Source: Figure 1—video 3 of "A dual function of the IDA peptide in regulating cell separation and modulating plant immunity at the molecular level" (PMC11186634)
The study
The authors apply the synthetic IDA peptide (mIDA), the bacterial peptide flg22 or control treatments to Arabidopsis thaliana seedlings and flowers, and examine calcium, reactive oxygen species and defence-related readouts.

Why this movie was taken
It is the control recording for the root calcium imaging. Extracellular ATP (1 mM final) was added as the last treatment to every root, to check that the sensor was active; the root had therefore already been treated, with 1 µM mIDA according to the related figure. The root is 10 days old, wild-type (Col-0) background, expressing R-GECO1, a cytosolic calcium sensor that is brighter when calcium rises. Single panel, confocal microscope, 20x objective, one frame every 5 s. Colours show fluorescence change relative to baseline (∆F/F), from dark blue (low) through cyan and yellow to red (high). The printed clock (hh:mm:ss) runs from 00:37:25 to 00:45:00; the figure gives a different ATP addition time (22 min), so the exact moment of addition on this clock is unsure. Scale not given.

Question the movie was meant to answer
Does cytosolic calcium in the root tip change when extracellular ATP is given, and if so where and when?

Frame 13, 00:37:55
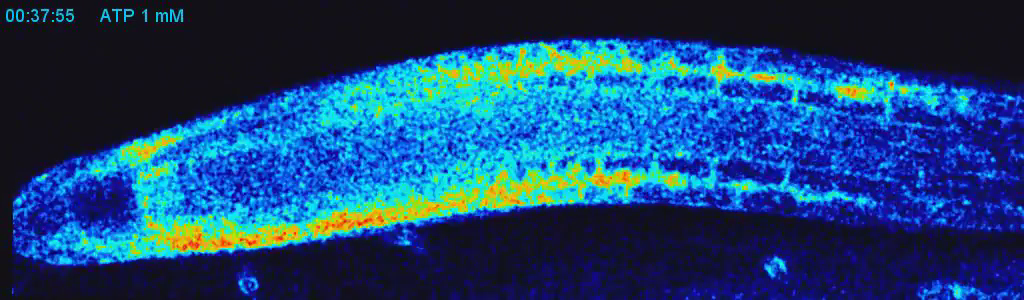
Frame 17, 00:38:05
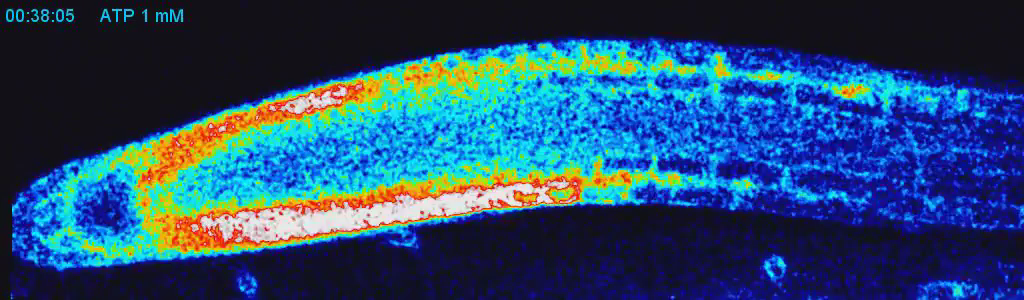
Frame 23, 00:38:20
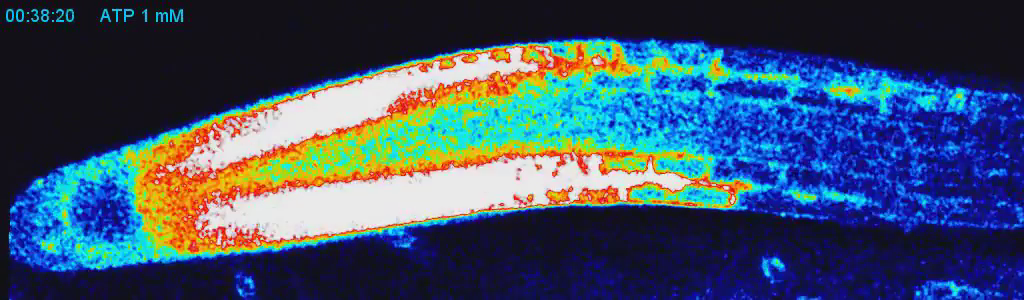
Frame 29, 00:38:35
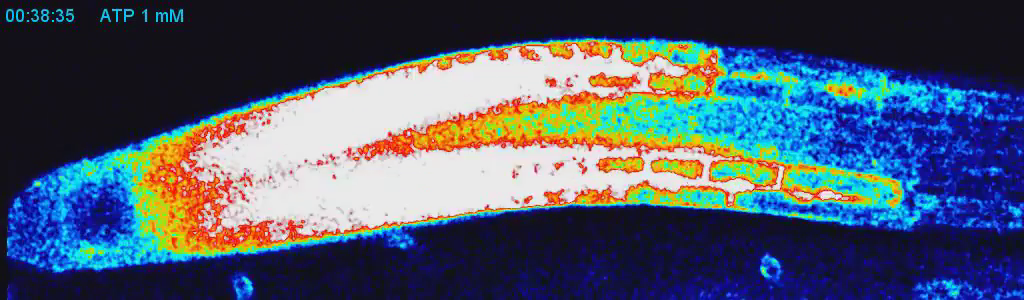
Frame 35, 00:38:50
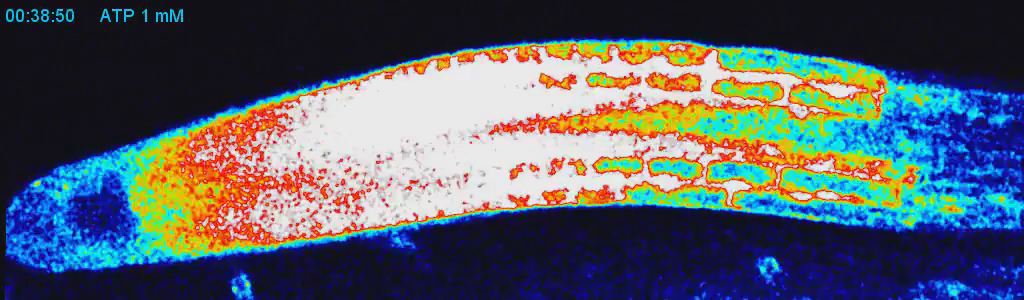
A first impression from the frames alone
Calcium front advances by jump and wait, with stops at transverse end walls. Seen in frames: whole cell rims switch on in turn, the front halts at end walls while the next cell stays low, then the next cell lights along its length. Both flanks do this at different times. Inference: each cell seems to fire as one excitable unit, with end walls acting as delay points. That could be relay through plasmodesmata, or separate cells crossing an ATP threshold. The wait times vary, from about one frame to 10-20 s, so the walls or the cells are not equivalent.

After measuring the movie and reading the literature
ATP calcium front climbs root cell by cell
In one root given ATP, the calcium rise climbs from the tip in cell-sized steps: at 6 of 7 end walls measured in the outermost cells, the next cell lit up about 7 to 17 seconds after the one before it, while each long cell lit along its whole length within about 7 seconds.

What is missing comes first: one root, 5 s sampling, no tracer, no local ATP, no plasmodesmatal block. Cause is therefore untested.

After 1 mM ATP, calcium rises first near the root tip on the lower flank and climbs toward the shoot. The first reader saw the front advance by jump and wait in inner elongating files. The stepping is real, but clearest in the outer files.

The movie holds 92 unique images, each shown twice, and the sample slides about 6 px. After correction I timed each position by when it crossed half of its own rise. The onset map breaks into cell-shaped blocks and kymographs are staircases ending at transverse walls. In the outer files, epidermis by position, 6 of 7 walls show a jump of 7 s or more (7, 13, 15 s lower; 1, 9, 11, 17 s upper), and both flanks beat a shifted-wall null. In 4 of 4 complete long outer cells onset changes by only 0.2-7.3 s along the cell (raw traces). In the inner files only 3 of 11 walls reach 6 s, most jumps are below one sample, and neither flank beats the null.

I read this as long outer cells firing nearly as units: a front moving steadily at about 11 px/s would need roughly 9-16 s to cross them. Unequal waits need not mean unequal walls. A steady mean rate to cell centres fits better than a fixed delay per wall (2.2 against 3.3 s), but timing from the tipward wall fits little better (3.0 s). The wait grows with cell length at six outer walls (post hoc, confounded with distance from the tip), not over all 11 delays (p=0.33). So length dependence is only a suggestion.

What carries the front is open. ATP was added 1:100 to the chamber, so its arrival could set the order; relay through plasmodesmata or a wall-space messenger would look the same here.

No other movie can test this: the mIDA signal in these cells is too weak, and the flg22 and flower movies do not resolve such cells in the frames viewed.

The paper reports ATP only as a positive control; Fig. 1a shows the sloping front, not cell steps. The nearest paper opened, PMC3797704, already shows tip-first ATP spread at cell resolution, and PMC10286661 argues for cell-to-cell ATP waves (abstract and introduction). What may be new is end-wall stepping with near-synchronous long outer cells; I found no report in the passages read. I judge it a finer-grained case of a known phenomenon. Next: more roots, imaging faster than 1 s, a tracer added with ATP, tip-only delivery, and inducible plasmodesmatal closure.

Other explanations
1. ATP arrival from the tip side, each cell having a threshold (~45% as sole carrier). For: ATP stock was added 1:100 to the chamber, so a mixing front is plausible; flanks start at different times. Against: a purely local response should give 9-16 s of gradient in long outer cells, 0.2-7.3 s is seen, so unit firing must be added. ATP arrival was not measured. 
2. Relay through plasmodesmata or a wall-space messenger (~20% alone, ~35% with ATP arrival). For: the next outer cell stays low until its neighbour is on; tip-only ATP work argues for propagation (PMC10286661, PMC6943698). Against: nothing here tests it; fixed delay per wall fits worst, though only modestly. 
3. Walls with different intrinsic delay, e.g. plasmodesmatal density (~20%, can coexist). Waits do vary (-1 to 17 s). Cell length and position are confounded with wall identity, so this is not excluded. 
4. Inner cells timed sideways by outer cells (~15%). For: inner walls within 20 px of an outer wall jump 2.5, 6.9, 6.2, 3.9, 8.0 s; the others 4.1, -0.8, -1.0, 2.2, 3.6, 3.6 s (post hoc). Against: overlap between groups, blur between files, no out-of-plane cells seen. 
5. Artefact of colour thresholds, drift or dark vacuoles (<5% outer file, ~30% for inner-file steps). Outer jumps survive own-baseline onset, 25% threshold and exclusion near walls; inner ones do not beat the null.

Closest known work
Nearest: PMC3797704 (opened): light-sheet imaging of Arabidopsis root tips, 0.1 mM ATP; lateral root cap responds first, then transition and elongation zones; differences in delay between single cells are noted (for glutamate) and spread is called percolation. Same: organism, stimulus, tip-first spread at cell resolution. Left as new: jumps at end walls, and timing within against between long outer cells, in one root. No such measurement was found in the passages read; its movies were not viewed.
PMC10286661 (opened; matches covered abstract and introduction only): ATP on the apex; argues for cell-to-cell propagation of a calcium wave. Differs: regional aequorin and GCaMP3 signals by its abstract.
PMC6943698 (opened): apex-only ATP across an air gap gives a sub-apical rise; regions, not cells.
PMC7503278 (opened): cell-type GCaMP3 lines; inward-moving waves with ATP suggested; no lengthwise stepping in passages seen.
PMC9586480 (opened): cotyledon wound waves attributed to amino acids diffusing in the apoplast; cell-to-cell timing alone need not mean plasmodesmatal relay.

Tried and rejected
Waits read from 184 file frames: rejected, frames are duplicated. Inner-file stepping as a statistical claim: not kept, p=0.14-0.17 at half rise, 0.79 upper at 25%. Length dependence as a general rule: not kept, rho=0.32, p=0.33 over 11 delays. Fixed delay per wall: worst of four fits, but not excluded; tipward-wall timing fits nearly as badly (3.0 against 3.3 s). Colour-threshold artefact: rejected for outer files. Early brightening of thin inner wall lines on the upper flank: treated as drift, not used. The 17 s wait: noisy, last cell cut off; raw traces suggest about 15 s. mIDA movie as replicate: signal too small. PMC10286661 searched for cell-level terms: no match in the text available.

